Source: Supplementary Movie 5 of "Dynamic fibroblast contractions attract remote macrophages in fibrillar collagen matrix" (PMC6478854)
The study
The authors culture macrophages with contractile fibroblasts (myofibroblasts) on fibrillar collagen gels, and test which chemical, structural or mechanical cues in the matrix affect macrophage migration.

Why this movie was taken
No myofibroblasts are present. Primary mouse bone marrow-derived macrophages, activated with LPS, lie on a collagen gel with 2 µm surface marker beads. A glass microneedle (tip about 5 µm, entering from the bottom of the view) is inserted 5 µm into the gel and sucks collagen into its tip, set to deform the gel at about 1 µm per min. Left: phase contrast; coloured, numbered lines are macrophage tracks. Right: dark panel with bright particles and the needle, unlabelled; probably the marker beads, but possibly fluorescent particles used to check for flow. Stated interval 5 min over 8 h; the file has 74 frames (about 6 h at that interval) and no printed clock, so exact timing is unsure. Scale bars 100 µm.

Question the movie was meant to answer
How, if at all, do macrophages move while the collagen is pulled locally without a myofibroblast?

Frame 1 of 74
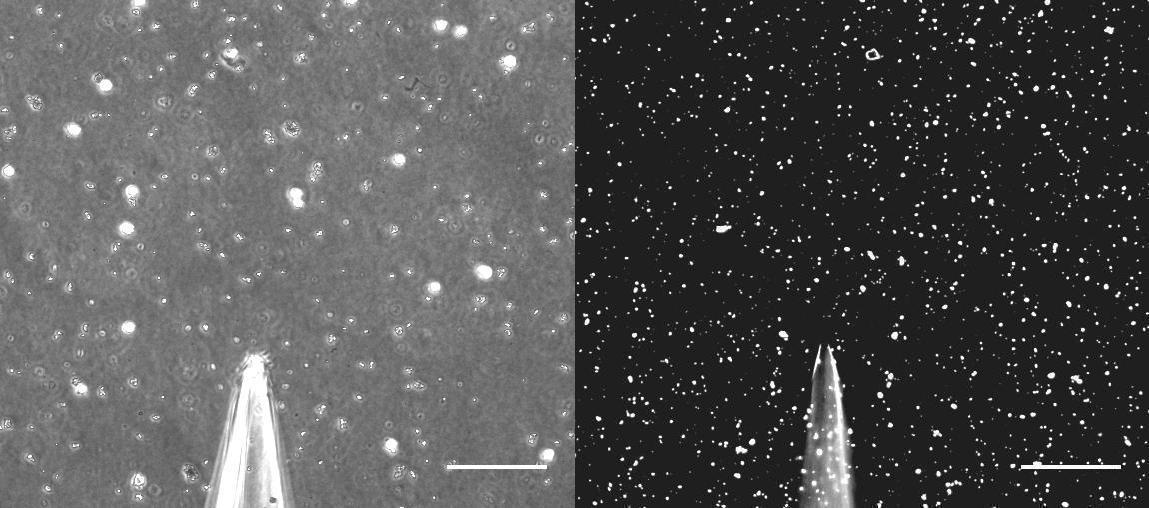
Macrophages lie on a network of collagen fibrils, which serves as both their foothold and a possible route for mechanical signals. In connective tissue, myofibroblasts pull such fibrils with actomyosin contraction. Work on other fibrous gels shows that these pulls can travel many cell diameters, because fibrils align and stiffen under load. Macrophages grip matrix through integrins and other adhesion receptors linked to actin, so they could in principle sense a displaced or tensed fibril, but they also follow chemoattractants. The microneedle separates these cues by pulling collagen with no myofibroblast there to secrete anything. LPS activation puts the macrophages in an inflammatory state, which may change their adhesion and motility.

At this point the macrophages appear scattered and unpolarised: most likely they are the larger rounded, phase-bright bodies, with no obvious leading edge, and the smaller specks are mostly marker beads or debris. Rounding suggests weak spreading on a soft gel, though one frame cannot show whether they are moving. The nearest clear candidates sit roughly 130 µm or more from the tip, so any early response would have to be carried through the matrix or fluid. The particles show no obvious crowding toward the tip, consistent with little accumulated deformation. Later, cell movement must be compared with bead movement to separate active migration from passive drag or suction flow.

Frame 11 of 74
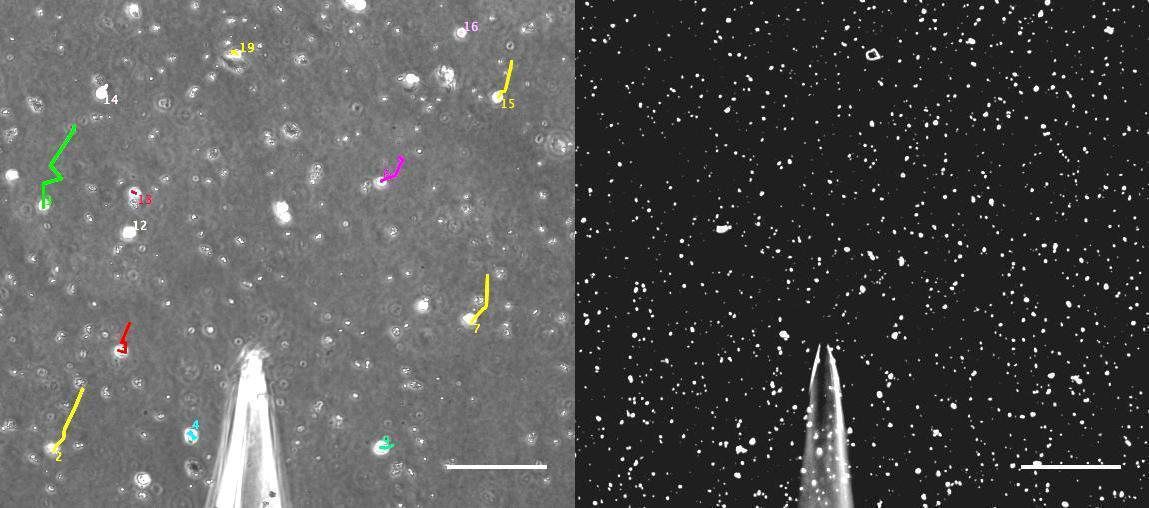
Several macrophages are now on the move, but they are not converging on the needle. The numbered tracks confirm that the rounded, bright bodies are the cells followed. Cells 1, 2, 3, 6, 7 and 15 all travel roughly the same way, toward the needle's base and slightly to one side. That brings 3, 6, 7 and 15 some 30 µm closer to the tip, while cell 2 ends nearly 50 µm farther away and cell 1 gains nothing. Cells 12, 13, 14, 16 and 19 barely shift.

Much of this comes in the first two frames, when cells 7 and 15 and two untracked cells each jump about 35–60 µm the same way; one of the untracked cells is soon leaving the field, away from the tip. The gel landmarks creep only 1–4 µm, inward from all sides, so the collagen has begun to yield but does not carry these cells. Near-synchronous jumps in one direction look most like loosely attached cells nudged by fluid. Cell 3 also travels about 85 µm while staying rounded, with pauses and turns that still allow active, amoeboid-like movement. Directed mechanosensing is not yet evident.

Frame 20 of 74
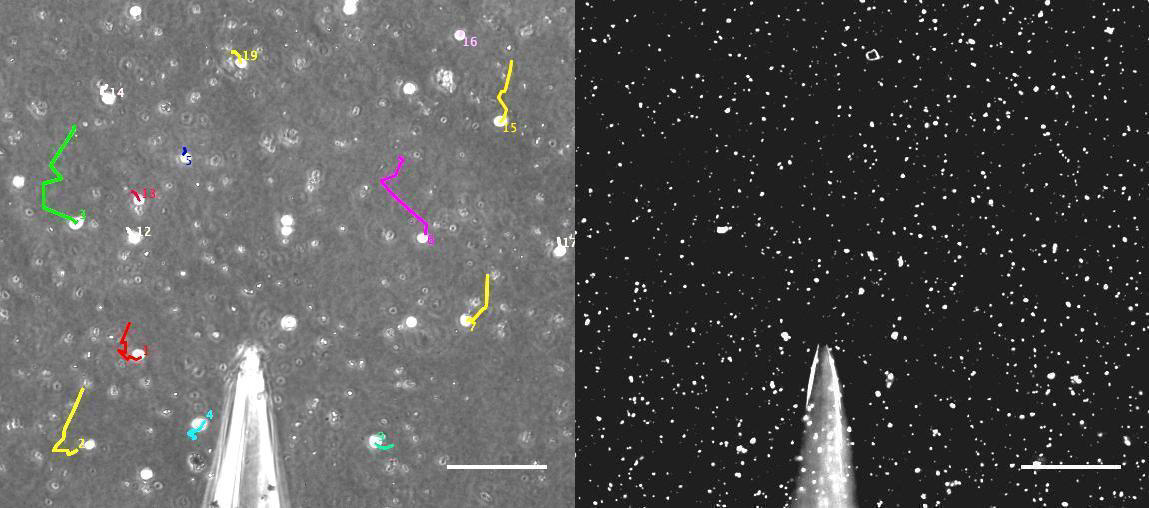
The macrophage population is starting to turn toward the needle, replacing the shared sideways drift. Cell 2 reverses and recovers about 35 µm toward the tip, and cell 3 gains a similar distance in an early burst, then pauses. Cells 1 and 4 gain roughly 15 µm. The response is uneven: cell 7 stalls, while cell 6 travels about 70 µm, mostly past the tip.

The collagen is now visibly drawn in as well. Specks and clumps on the gel slide 5–8 µm toward the tip from all sides, even more than 250 µm away, so the pull spreads far through the fibril network. Cells 12 and 13 advance 8–9 µm almost exactly with the gel beneath them, which means they are being carried rather than migrating. Cells 2 and 3 move several times farther than their local gel, so carriage cannot explain them. Suction flow would also point inward, but a simple sink should move nearer cells most, yet distant cell 3 outruns cell 4. Unequal adhesion could blur that rule. Active migration guided by fibril tension or displacement is now plausible, though unproven. Cell 5 and a rounded cell near the tip appear without an approach track, probably settling from the medium.

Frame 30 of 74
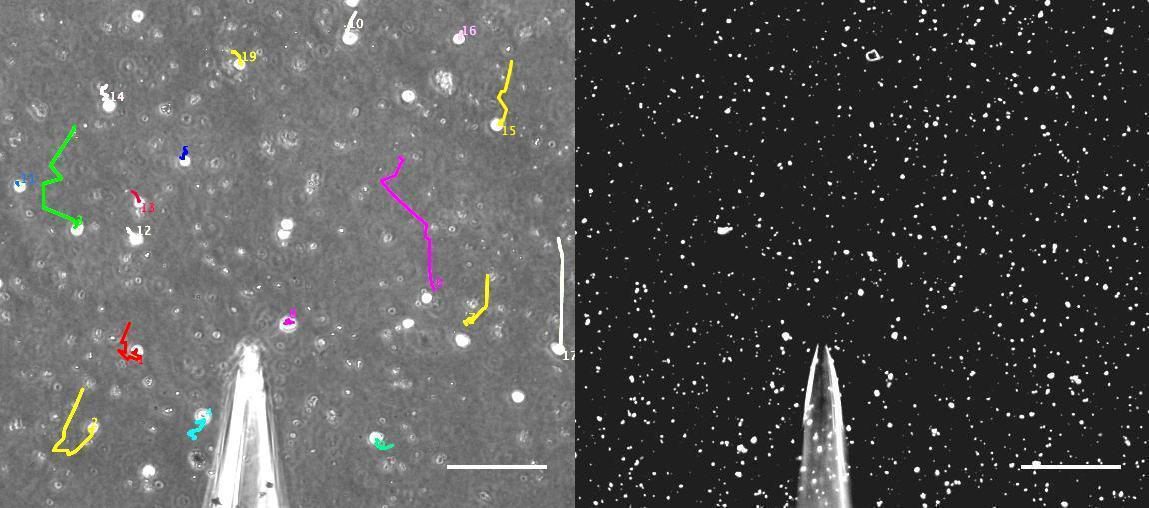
The macrophages keep a weak inward bias, now from both sides of the tip: cells beside the needle shaft (2 and 4) move up toward the tip, while 3, 10 and 14 approach from the far side. Opposing directions argue against one shared drift. Most gains are about 5–10 µm; cell 10 gains roughly 30 µm. The gel itself nearly pauses, with landmarks advancing only 1–3 µm, so these gains are mostly the cells' own. Cells 12 and 13 advance just 2–3 µm, as the gel does, and cell 9 gains nothing.

The longest runs are less well aimed. Cell 17 covers nearly 100 µm, almost half in one quick burst, yet ends only about 15 µm closer; cell 6 travels 60 µm to gain about 20 µm. Both stay round and run nearly parallel to the needle, so poorly attached cells carried by fluid remain possible. Meanwhile cell 1 jitters in place, and cell 8, some 45 µm from the tip, shows no net approach, which a simple suction sink would not predict unless it grips more firmly.

Adhesive macrophages may be sensing fibril strain already built up in the gel, but uneven attachment could produce much of this variation.

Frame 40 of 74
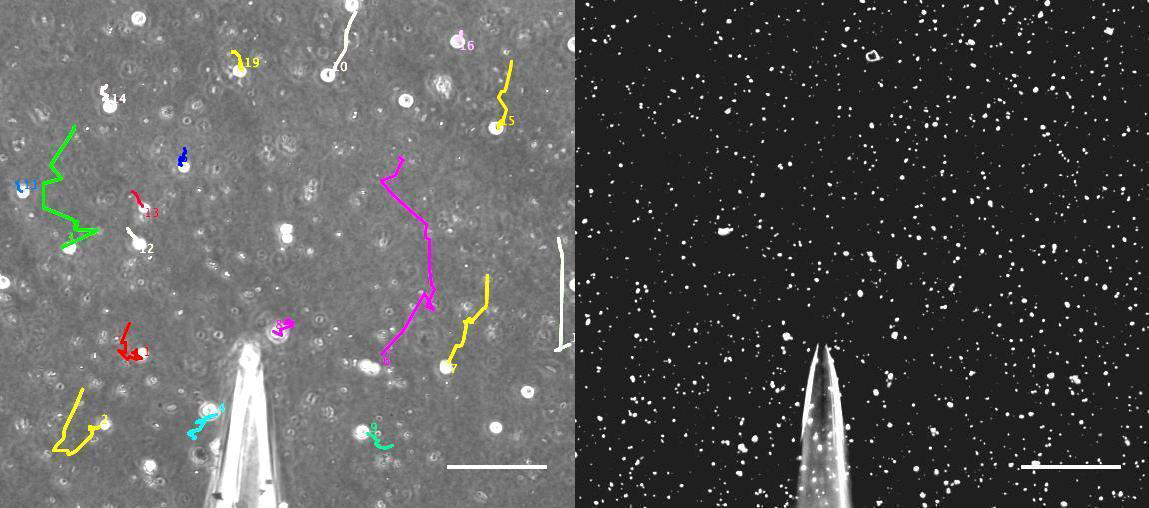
The macrophages now converge more clearly on the needle from all sides, strengthening the inward bias. Cell 10 gains about 40 µm in an early run, then pauses. Cell 17, stationary for some time, leaves in the last two frames and runs nearly 50 µm obliquely, ending about 25 µm closer. Cells 2, 7 and 9 gain roughly 13–17 µm, cell 4 somewhat less, and cell 3 almost nothing.

The gel is on the move again: its landmarks slide another 4–6 µm inward. Slow cells 5, 11, 12 and 19 advance by nearly the same amount, so the collagen is probably carrying them and their creep is not evidence of migration.

Cell 6 reaches an almost stationary untracked neighbour, and the two then move tens of micrometres together, most in a late burst. They may adhere to each other, but two rounded cells moving this fast could also be loosely attached and carried by fluid.

Cell 8 now closes about 12 µm on the tip, so its earlier lack of approach is weaker evidence against suction than I suggested. For the faster cells, convergence with pauses and unequal steps beyond the gel's own movement fits active sensing of fibril displacement, but flow is not excluded.

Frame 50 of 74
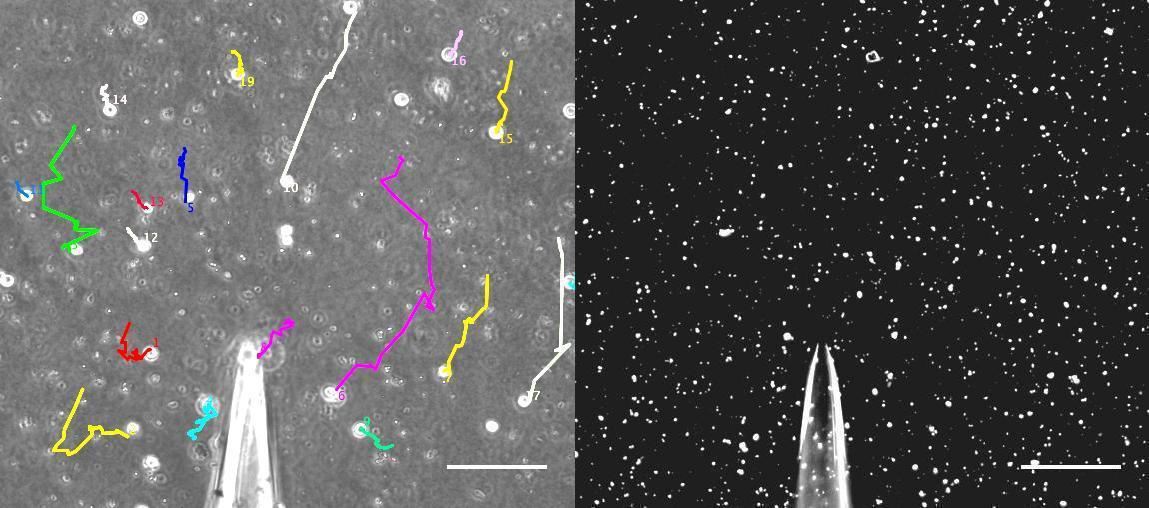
Macrophages are now reaching the needle: cell 8 closes on the tip in small steps, then halts beside it. It blurs into a ringed halo, so it is probably shifting height at the gel or glass surface, and it has not been swallowed by the tip.

Recruitment also extends far out. Cell 10 runs nearly 120 µm almost straight inward, with close to 100 µm of that in two successive steps of about 50 µm each. Cells 5 and 6 (with its partner) gain about 30 µm, cell 2 just over 20 µm, and distant cell 16 about 15 µm. Cells 7 and 9, much closer than 10, advance only 2–3 µm, and a rounded pair ahead of cell 10 stays put.

The gel landmarks add only 1–4 µm inward, enough to account for 7 and 9 but not for the runners. If frames are 5 min apart, cell 10's burst of about 10 µm/min is very fast for a macrophage and suggests weak attachment, perhaps with fluid help. Yet suction alone does not readily explain distant cells outrunning nearer ones, unless adhesion differs. Mechanosensing of the strained fibrils remains plausible, especially for the slower, stepwise cells.

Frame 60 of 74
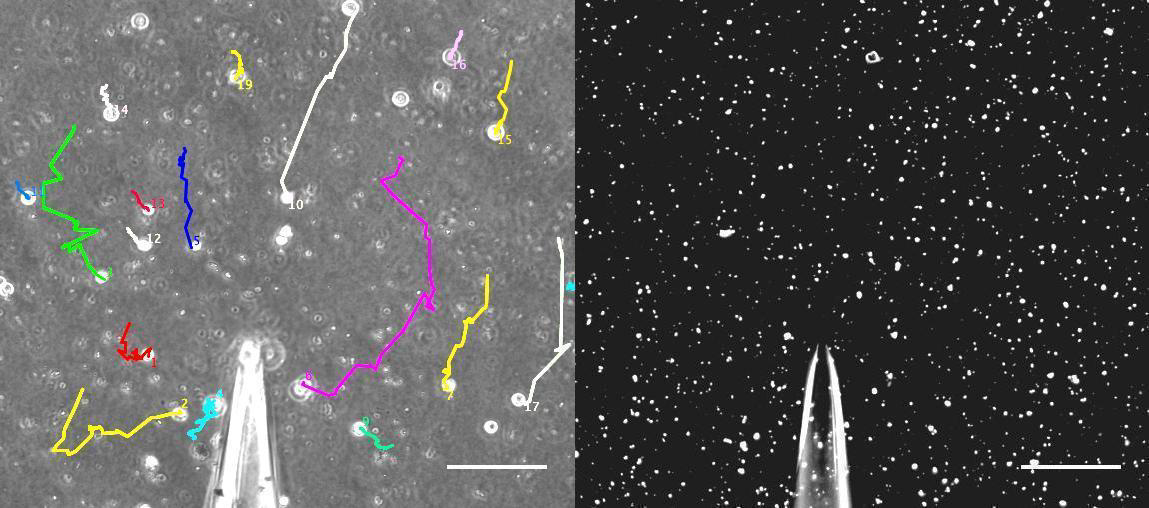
The macrophages are still being recruited, and several that had wandered now correct course toward the needle. Cell 3 turns inward and gains about 35 µm, mostly early. Cell 6 bends from its oblique run and gains nearly 30 µm; it and its neighbour are no longer distinct, and the body acquires rings like cell 8's, so it is probably shifting height. Cell 2 runs about 45 µm toward the shaft and then slows, while cell 5 steps a similar distance toward the tip. If frames are 5 min apart, cell 5 averages about 1 µm/min, plausible for active migration.

The gel has almost stopped, with landmarks advancing about 1 µm or less, so this interval gives the cleanest separation so far between the cells' own runs and passive carriage. Cells 9, 11, 12, 13 and 19 nearly stop along with the gel, as carried cells should.

The response remains uneven: nearer cell 1 only jitters and cell 7 slips slightly away. Cell 10 slows behind the rounded pair. Late turns fit cells that intermittently sense fibril strain through their adhesions, although detachment into weak flow could also restart a stalled cell. Cell 8's ringed halo stays beside the tip, consistent with arrest there.

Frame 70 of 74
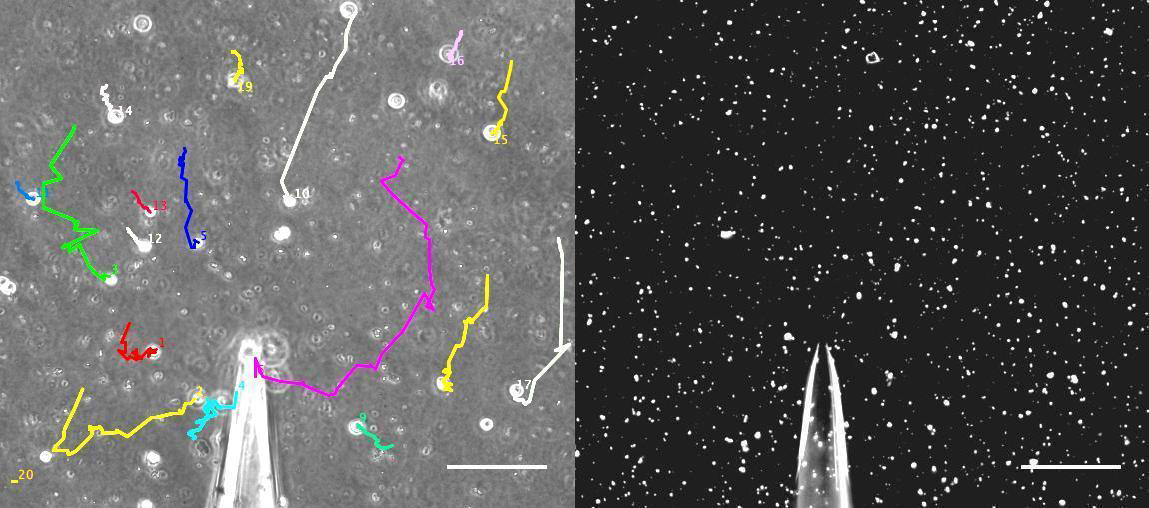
The macrophages are now accumulating at the needle. Cell 6, probably still with its partner, closes roughly 25–30 µm in a few frames, then settles against the shaft just behind cell 8. It spreads into rings as cell 8 did, so arriving cells probably change height where the glass enters the gel. Tracks 6 and 4 jump onto the glass, but ringed bodies remain beside it, so I would not read these as cells climbing the needle or being sucked in.

Cell 2 gains about 20 µm and nears cell 4, while 1 and 3 creep inward by under 10 µm. Cells 5, 7 and 10 stall. The gel resumes its slow slide, with landmarks adding about 1–4 µm, so part of the small creep is carriage.

A distant newcomer, cell 20, enters and covers about 40 µm roughly needleward in two frames, while nearer cells pause. The gel cannot have carried it that far. Such a run could be a response to fibril-transmitted cues. But at about 4 µm/min if frames are 5 min apart, its rounded body suggests weak attachment, so flow remains possible.

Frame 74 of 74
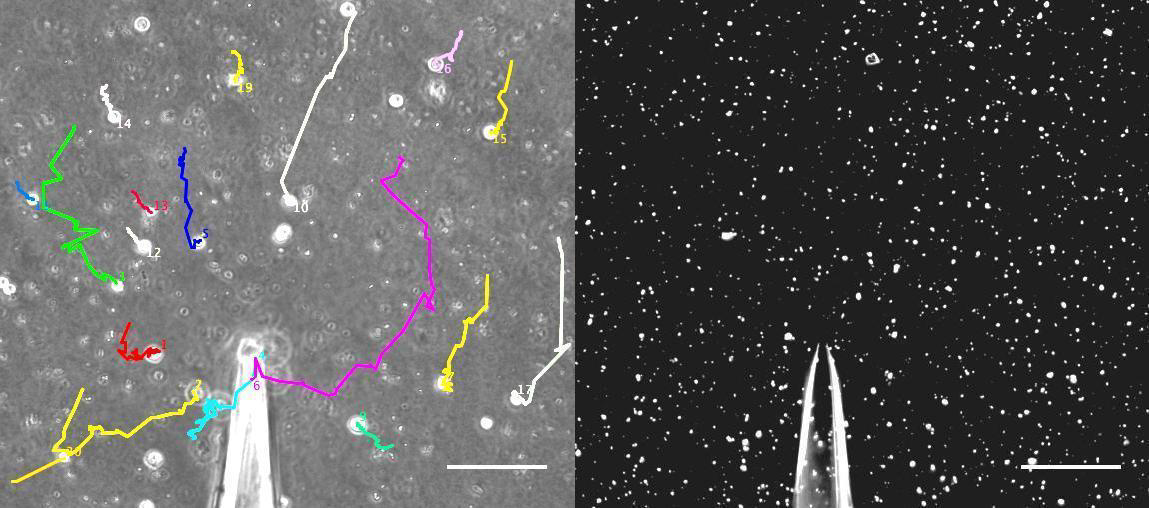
The macrophages end the recording still being drawn toward the needle, including some far from it. Cell 16, roughly 350 µm away, moves about 15 µm almost straight inward, mostly in one early step. Cell 20 likewise advances about 14 µm, then barely creeps, while cell 3 edges in by about 8 µm. Cells 1, 5, 7 and 10 hold still. Cell 2 gains rings without advancing, so it is probably changing height near the shaft. Cell 8 and the body followed as 6 remain arrested.

All numbered cells still followed end nearer the tip than they began, from all around it, although the tracked cells may have been selected. The gel has converged too: landmarks 60 µm to more than 250 µm from the tip have slid about 20–25 µm inward. That accounts for most of the net approach of slow cells 1, 12, 13 and 19, about 25–30 µm each, which therefore report dragging of their foothold. It cannot account for cells 2, 3, 5, 6 and 10, which gained about 85–190 µm. Locally pulled collagen thus accompanies both passive carriage and much longer runs without myofibroblasts. Intermittent sensing of fibril strain is a plausible reading of the long runs, but the movie cannot identify the sensor or exclude flow on loosely attached cells.

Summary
Here the needle supplies the pull in place of a myofibroblast; in other fibrous gels such pulls spread several cell diameters (PMC5331102). Times assume 5 min per frame. Over the first 50 min, rounded cells moved in a shared oblique direction, several jumping almost together in the first two frames. By 95 min (frame 20) cells 2 and 3 had turned inward, and by 145–195 min cells approached from several sides, in bursts separated by pauses. Cell 8 stopped beside the tip by about 245 min and cell 6 beside the shaft by about 345 min. By 365 min all numbered cells still followed were nearer the tip, including cell 16, about 350 µm away.

The gel itself converged on the tip from all sides. Specks and clumps among the cells slid about 20–25 µm inward over the movie, most between frames 11 and 20 and again between 30 and 40, and almost none between 50 and 60. The separate particle panel, which changes only about every third frame, shows the same convergence but only about 3–7 µm, so it may be another depth or recording.

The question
Two kinds of movement occur without a myofibroblast. Slow cells (1, 12, 13, 19) end only 25–30 µm nearer, most of it carriage by the gel. Cells 2, 3, 5, 6 and 10 gain about 85–190 µm, far beyond their local gel. Frames 50–60 separate the two best: the gel nearly stops while cells 2, 3 and 5 run 35–50 µm inward. Frame 11 is the counterexample, with little orientation yet.

The movie answers "how do they move" fairly clearly, but "why" only partly. Myofibroblast secretion is ruled out as a requirement, and passive carriage cannot explain the long runs. Suction flow, signals from other macrophages and selection of tracked cells remain possible. Particles stuck to the gel would not report fluid flow, and this movie has no needle without suction.

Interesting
First, cells stay rounded yet burst: cell 10 covered nearly 100 µm in two successive frames. This could be low-adhesion amoeboid movement or loose cells nudged by fluid. The bursts are clear, the cause uncertain. Fixed macrophages or cell-sized inert beads would test flow; integrin or ROCK inhibition with actin imaging would test active movement. Inside collagen gels, marrow-derived macrophages can sense mechanics without integrins (PMC10936955), though these cells lie on the surface, where leukocytes do need them.

Second, responsiveness does not follow distance. Cells 10 and 20 ran far while nearer 1, 7 and 9 often stalled, and 12 and 13 simply rode the gel. Cells may differ in adhesion: strongly adhesive inflammatory macrophages migrate poorly in fibrin gels (PMC6262406). Or they may sit on differently loaded fibrils. I am fairly sure of the variation, not its source. Tracking fibrils and strain beneath each cell, and subtracting that movement, would help.

Third, cells 8 and 6 gain ringed halos as they arrest, which could mean entry into the gel or climbing onto glass. My confidence is low, because distant cells and gel specks also acquire rings, suggesting focus drift or a gel surface that changes height as it is drawn in. Confocal z-stacks of labelled cells and collagen would decide.

